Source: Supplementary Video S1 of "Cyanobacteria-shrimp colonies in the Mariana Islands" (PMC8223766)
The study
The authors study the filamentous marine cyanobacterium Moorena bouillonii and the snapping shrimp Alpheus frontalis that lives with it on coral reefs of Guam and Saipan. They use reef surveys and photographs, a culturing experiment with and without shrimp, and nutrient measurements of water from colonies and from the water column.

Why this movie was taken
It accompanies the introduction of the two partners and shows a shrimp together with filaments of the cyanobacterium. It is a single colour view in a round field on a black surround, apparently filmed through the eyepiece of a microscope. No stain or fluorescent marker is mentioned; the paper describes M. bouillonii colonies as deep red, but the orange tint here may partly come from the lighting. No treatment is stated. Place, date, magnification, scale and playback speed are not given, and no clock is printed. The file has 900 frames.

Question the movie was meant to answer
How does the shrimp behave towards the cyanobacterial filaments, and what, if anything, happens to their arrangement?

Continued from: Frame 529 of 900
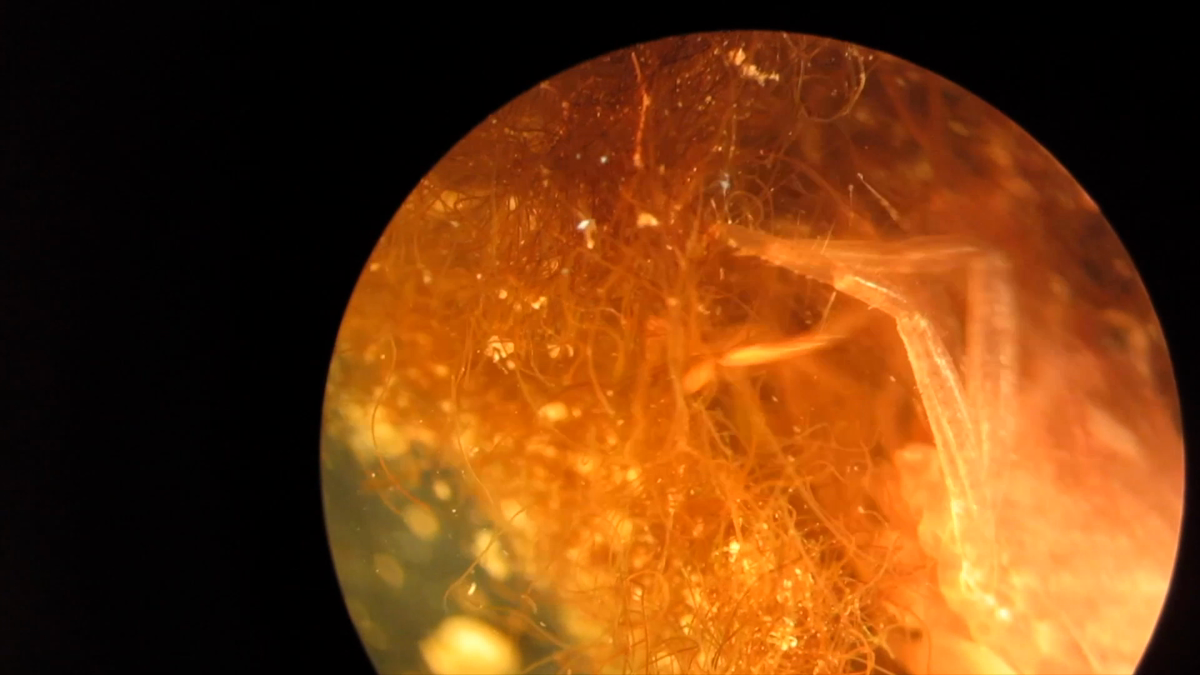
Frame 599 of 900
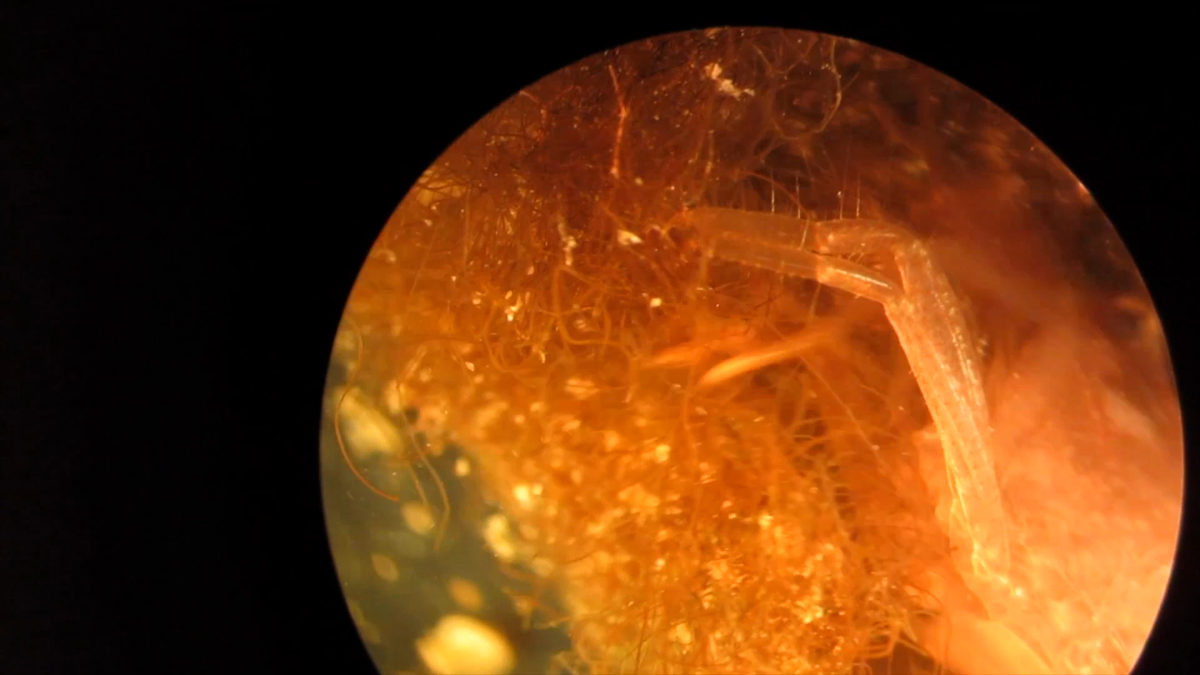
The shrimp pulls the margin in once more: a slender limb stretches to the mat's outer margin, and as it withdraws the margin follows quickly inward. The pull is about as large as the earlier strong ones in this view, but here the edge is still in at the end, leaving loose filaments exposed. Felt around the planted leg ends instead shifts slightly away from the body, as it did in the previous pull, so the mat is probably squeezed between a brace and a pull. Whether the hold outlasts the tension is unclear, since earlier holds in this view did not.

One walking leg first leaves its planted partner and reaches deeper into the felt, where a slender limb comes alongside its end. It then lifts back and settles beside the partner, just as the margin moves, repeating the pairing of leg placement and pull seen before. The reaching leg's spiny edge and hooked end could catch strands as a comb or hook, while the slender limbs probably carry pincers. The meeting of their ends could be a strand handoff or cleaning; no transfer or stitch is visible.

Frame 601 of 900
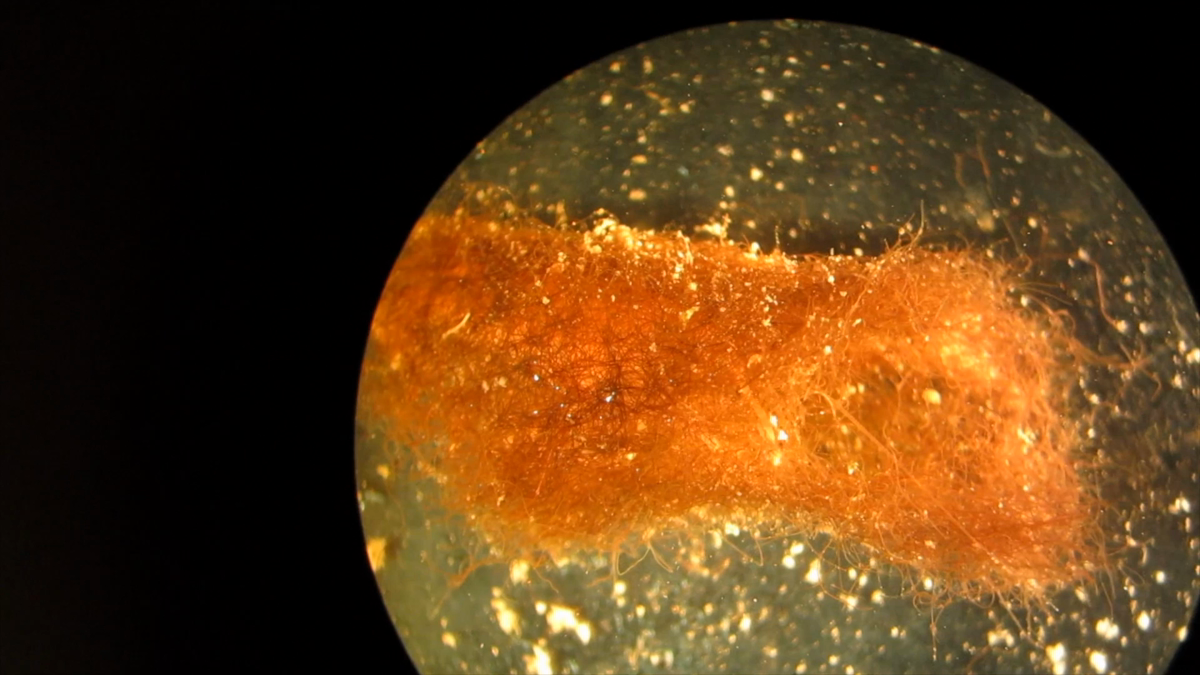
The Moorena felt now forms a compact, band-like piece with a slight waist, and no shrimp is visible on it. The recording has cut to a wider view, so the change of shape was not filmed, and neither the elapsed time nor whether this is the same mat can be known.

If it is the worked mat, it keeps a coherent form with no leg visibly pulling on it, which would suggest that tangling or stitching can hold the felt once tension is gone. The middle is dense, with a fine dark mesh of crossing strands. The looser free end has a thinner hollow bordered by thicker felt, and strands gather obliquely toward the waist beside it. This could be the mouth or wall of a tube like those A. frontalis is known to build, perhaps with the shrimp inside. A thin patch in a flat mat would look similar, and no seam or lumen is clearly resolved.

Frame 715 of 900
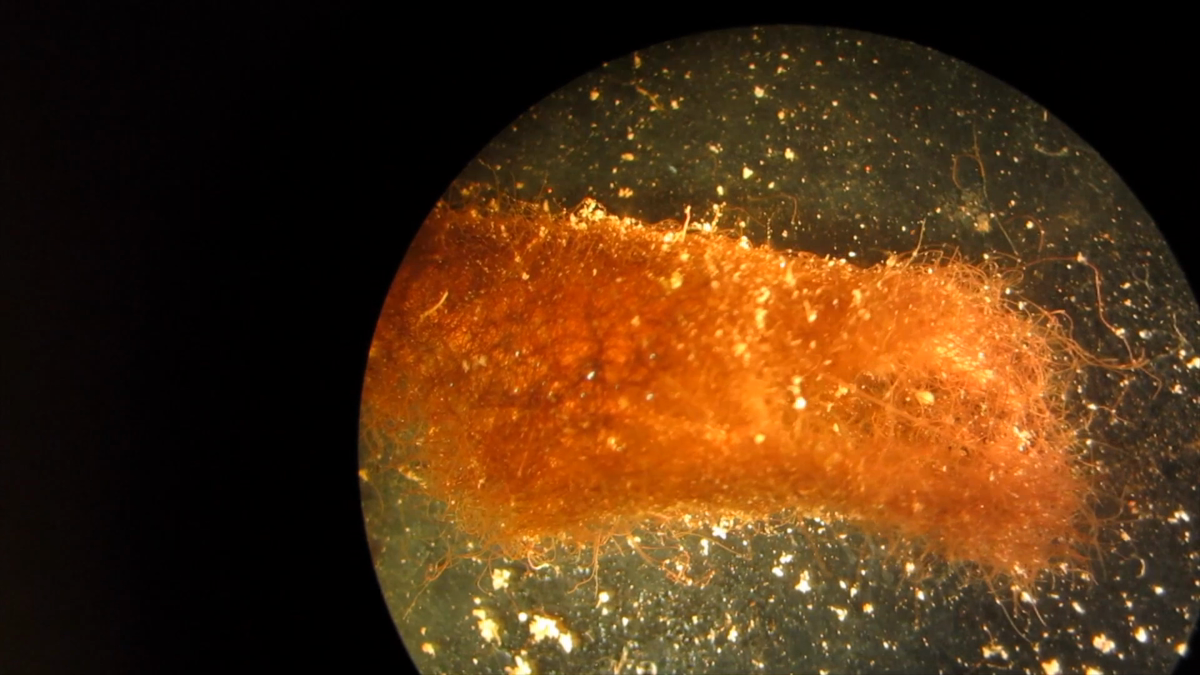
The shrimp is probably working this felt from beneath or inside it, and its pulls now reshape the free end. Pale rods come and go at the waist side of the hollow: a straight one, a crossing pair, long ones toward the hollow and a sharply bent one. Such quick, jointed changes fit legs seen through thin felt, and no body lies above the mat to supply them. Occupying a tube and crawling under a flat mat could look alike.

The felt moves with this activity. About halfway through, the nearer margin of the free end jerks inward and blurs against sharp dish particles, as a lifted flap would. A stronger pull follows, narrowing the free end by about a quarter at its peak, and only part is given back. The free end finishes roughly a tenth narrower, though tilting of the flap may contribute. Near the end a quick jerk turns strands and particles that slanted toward the far margin into a more transverse line. The hollow is partly covered along its nearer and waist sides, which would fit drawing felt across a thin patch, but softer focus may exaggerate it and no strand is seen threaded.

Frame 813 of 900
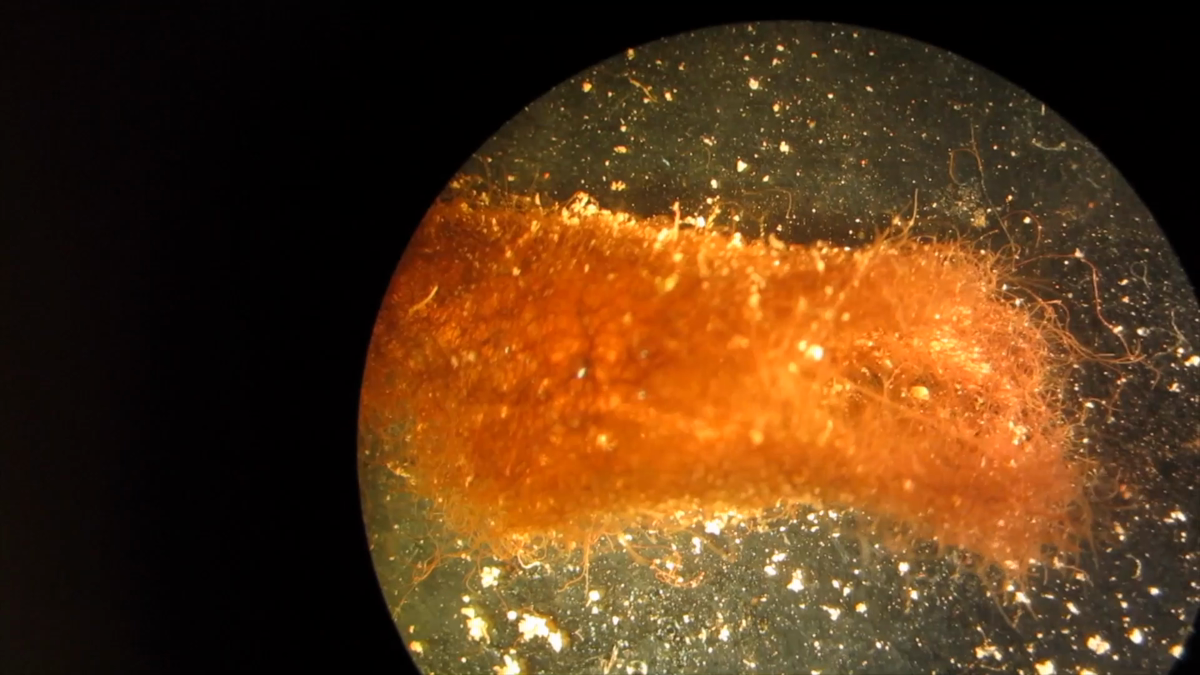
The hidden shrimp pulls on the felt's free end in three separate strokes while it keeps working one spot, the waist side of the hollow. Each time, the nearer margin of the free end draws in by up to about a sixth of the width, then spreads back while particles on the dish stay put. The strokes come roughly 30–40 frames apart, about the spacing from the last strong pull to the first of these, so the handling looks cyclic. The margin ends close to where it began.

Pale, jointed rods and a bright-tipped piece appear and fade beside the hollow through these cycles, in nearly the same place. That repetition strengthens the case for legs beneath or inside the felt. The flap blurs against the sharp dish particles, which suggests it also lifts, as a sheet would when tugged from underneath. Recoil after every stroke points to elastic felt that has not been fastened.

Repeated visits to one spot would fit stitching, as known in other alpheids, or picking food. The hollow stays open and its cover has not clearly progressed, while the transverse line of strands keeps its new direction. No strand is seen threaded or seam formed.

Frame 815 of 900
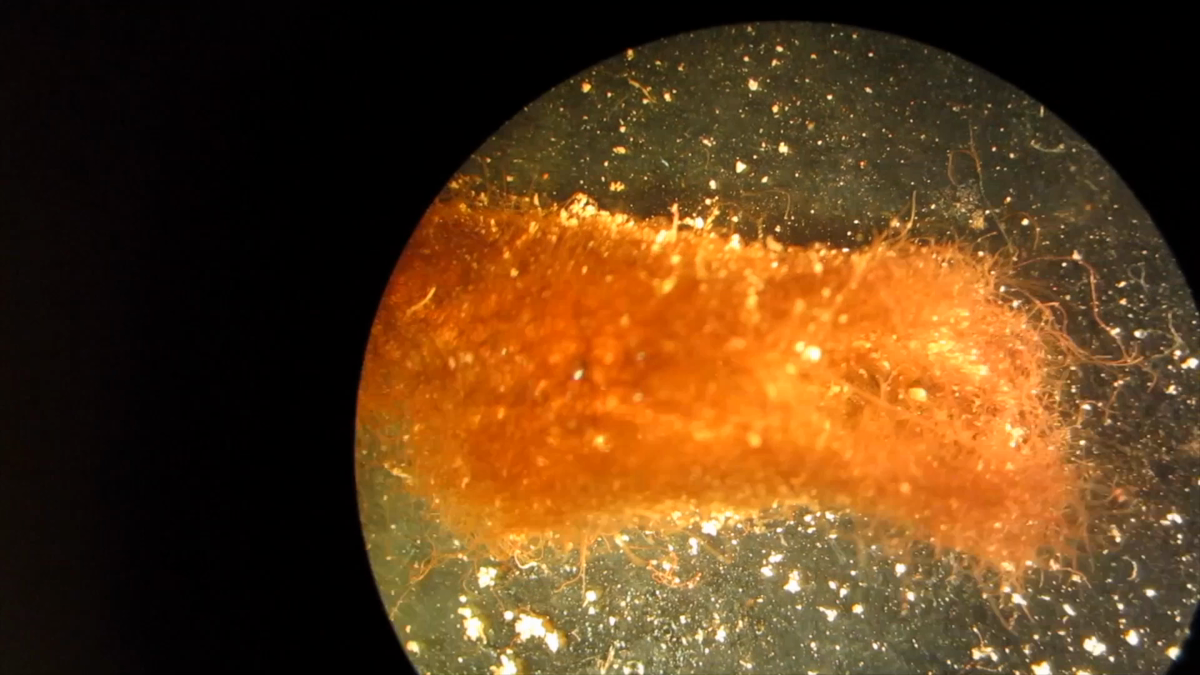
The Moorena felt holds its shape over this very brief interval, and no new stroke by the hidden shrimp can be made out. The pale grain stays in the hollow, the same strands cross beside it, and the free end's long margin neither draws in nor springs back; the small shift is shared with particles on the dish. The felt's brighter look is an exposure change, not a change in pigment or density.

The shrimp could be pausing between strokes or holding steady tension, since no leg is distinguishable in the worked spot. Such a short stillness cannot show whether the free end is held by tangled filaments alone. The open hollow adds nothing to the case for mending, and no seam is visible.

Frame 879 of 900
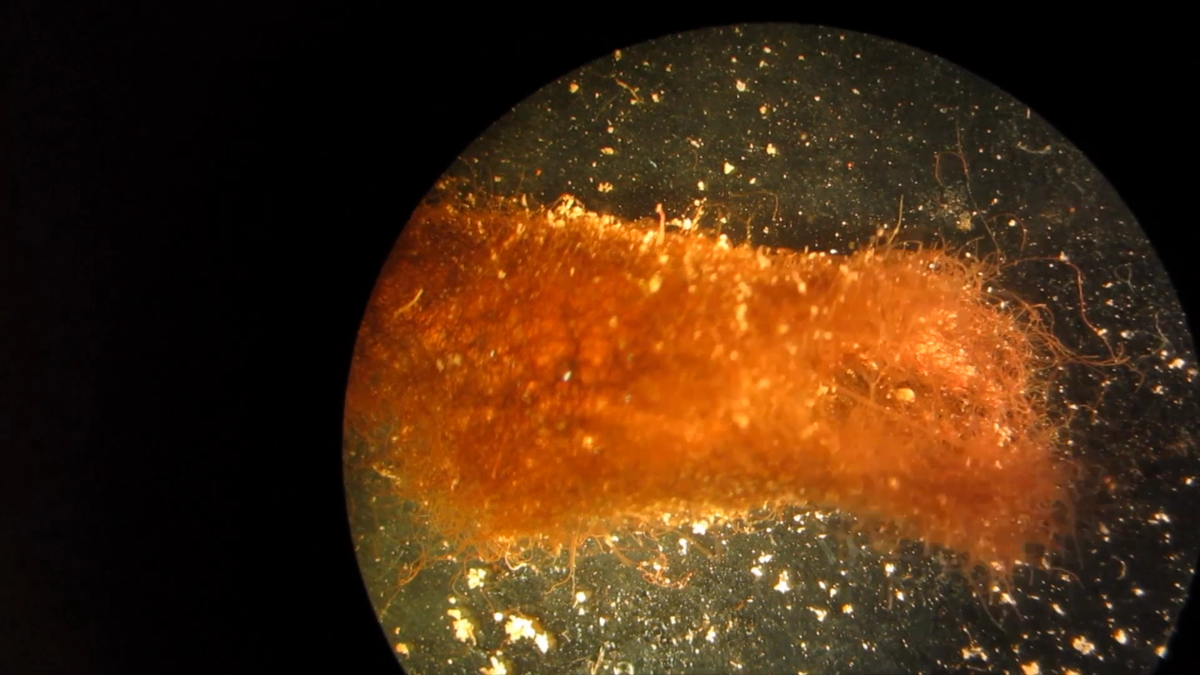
The hidden shrimp resumes its strokes at the waist side of the hollow, so the stillness in the last note was only a pause. Early on, a bright patch and then a pale, oblique rod appear at the waist and disappear while the free end's margin stays still; later a bright tip and a short, curved piece return to nearly the same place before fading again. This extend-and-withdraw pattern fits a jointed leg reaching up to, or through, thin felt.

The felt is then tugged twice more. Measured against dish particles, the free end's nearer margin draws in and springs back, and later draws in again, with the second tug easing as the interval ends. Both are shallower than those before but similarly spaced, so the cyclic pulling continues more weakly. The recoil leaves little net change, which fits felt that yields without being fastened. The flap stays soft while particles on the dish are sharp, so it is probably held slightly off the dish; its darker look is at least partly a lighting change. The hollow stays open, with the pale grain and crossing strands still there, which weakens the idea that it is being closed. Stitching, feeding or holding the felt all remain possible, because no strand is seen threaded.

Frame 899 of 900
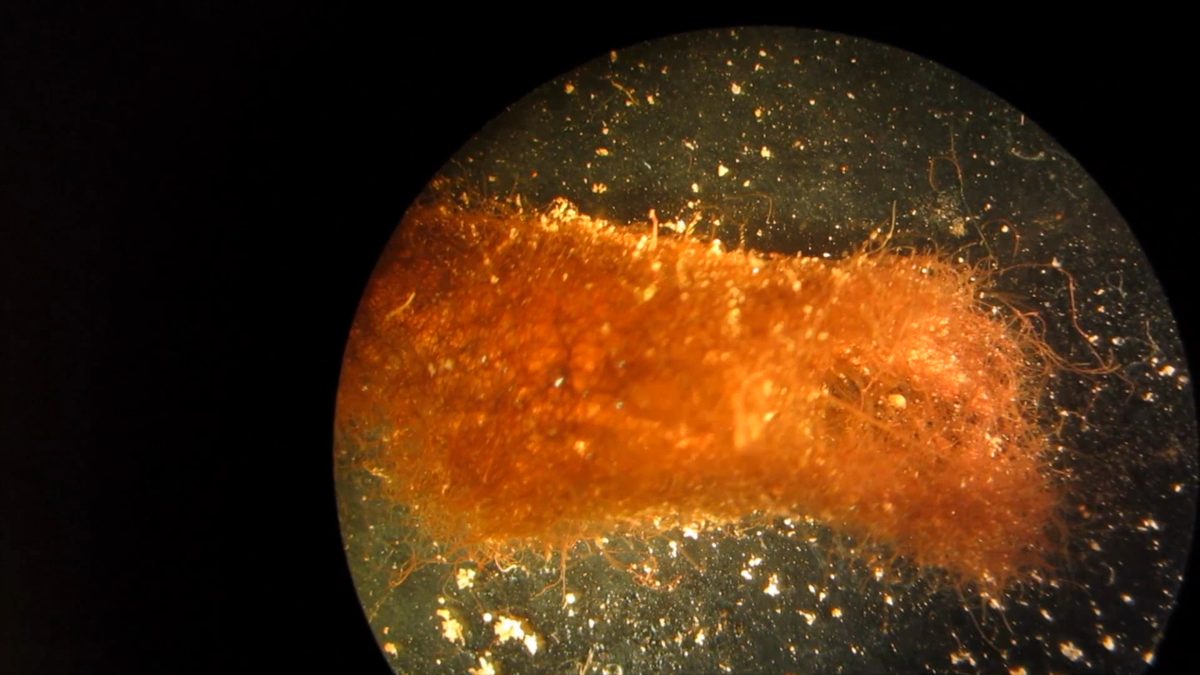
The shrimp makes one more stroke at the waist side of the hollow while the Moorena flap beside it relaxes. A pale tip brightens there, becomes a curved piece, stretches obliquely toward the nearer margin, then shortens to a broad bright patch, as a leg bending and extending beneath or inside the felt would. The flap's filaments sharpen early in this sequence and its margin spreads outward against the dish particles, then stays there. This fits a lifted sheet settling as tension eases, and supports the earlier lifting interpretation, although a push from below is possible.

The hollow stays open with the same grain and crossing strands, so this stroke has not closed it. Across the movie, the shrimp's legs repeatedly draw, release and locally rearrange the felt, probably because sheathed, tangled filaments transmit force and partly recoil. That handling fits shelter building, but no stitch, lasting seam or feeding is shown, and a completed tube remains an inference.

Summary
The system couples a shrimp's jointed limbs to a fabric of Moorena filaments, whose tough sheaths and tangling probably spread each local tug. There is no clock, so times are frame numbers, and cuts divide the movie into three views. In frames 1–299, the exposed shrimp hauls the near edge of the mat inward again and again, first while its whole body slides across (13–21), then mainly with its legs (49–65, 81–93, 137–149). Each time the edge recoils, until a last pull from about 221 holds to 299 with one brief give. The opposite edge barely moves. In the close view (301–599), walking legs mostly brace in the felt but sometimes reach into it, while slender, pale-tipped limbs, probably the pincered second legs, work the edge. Three similar pulls come at 387–401, 475–485 and 583–599; the first two recoil and the third is still in at the cut. In frames 601–899, the felt is a compact band with no body visible. Jointed pale rods repeatedly appear near a thin hollow, probably legs of a shrimp beneath or inside, and the flap beside them is tugged in and released about every 30–44 frames from 689. The hollow is partly covered by 715, then stays open.

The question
The movie answers this partly. The authors title it as weaving. It shows clearly that the shrimp actively handles the filaments with repeated reaching and pulling, and that this deforms the mat locally, drawing margins in and bunching or aligning filaments. Most pulls recoil within tens of frames. The longest hold among the exposed pulls (about 225–299) may depend on legs still in the felt, and cuts follow frames 299 and 599, so the banded felt from 601 may be a different mat or a later stage. Within the last view some change outlasts single strokes: strands turned transverse at 705–711 stay so to 899, and the free end finishes roughly a tenth narrower than at 601, though flap tilt may contribute. No strand is seen threaded, no seam forms, and feeding is neither shown nor excluded.

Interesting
1. Walking legs seem to anchor the felt while slender limbs pull it. In two of the three close-view pulls (475–485, 583–599) a lifted walking leg settles beside its partner as the margin comes in, and felt by the planted ends shifts away from the body. This could be a brace-and-pull stroke. I am fairly sure of the timing and moderately sure of the limb identities, helped by rings on a slender limb (461, 497). Sharp side-view filming, then restraining one leg pair at a time, would test it.

2. The felt recoils after most pulls yet holds much longer after the last exposed one (225–299). Its elasticity could make building depend on repeated pulls or fastening. I am fairly sure of the recoil, unsure what holds the felt. Removing the shrimp mid-pull and stretching mats with known forces would separate leg tension from entanglement.

3. The hidden shrimp tugs the flap in six spaced strokes (peaks near 689, 729, 765, 795, 839 and 873) while leg-like rods return to one spot. A repeated motor cycle would suit stitching, but also feeding or maintaining an opening. I am fairly sure of the repetition, and unsure of the purpose. Filming from below, tracking marked filaments and checking the gut for Moorena would distinguish these. The partnership may matter to the cyanobacterium too: it lacks genes for nitrogen fixation, and in a laboratory test it absorbed ammonium and phosphate excreted by the shrimp [PMC4129413].

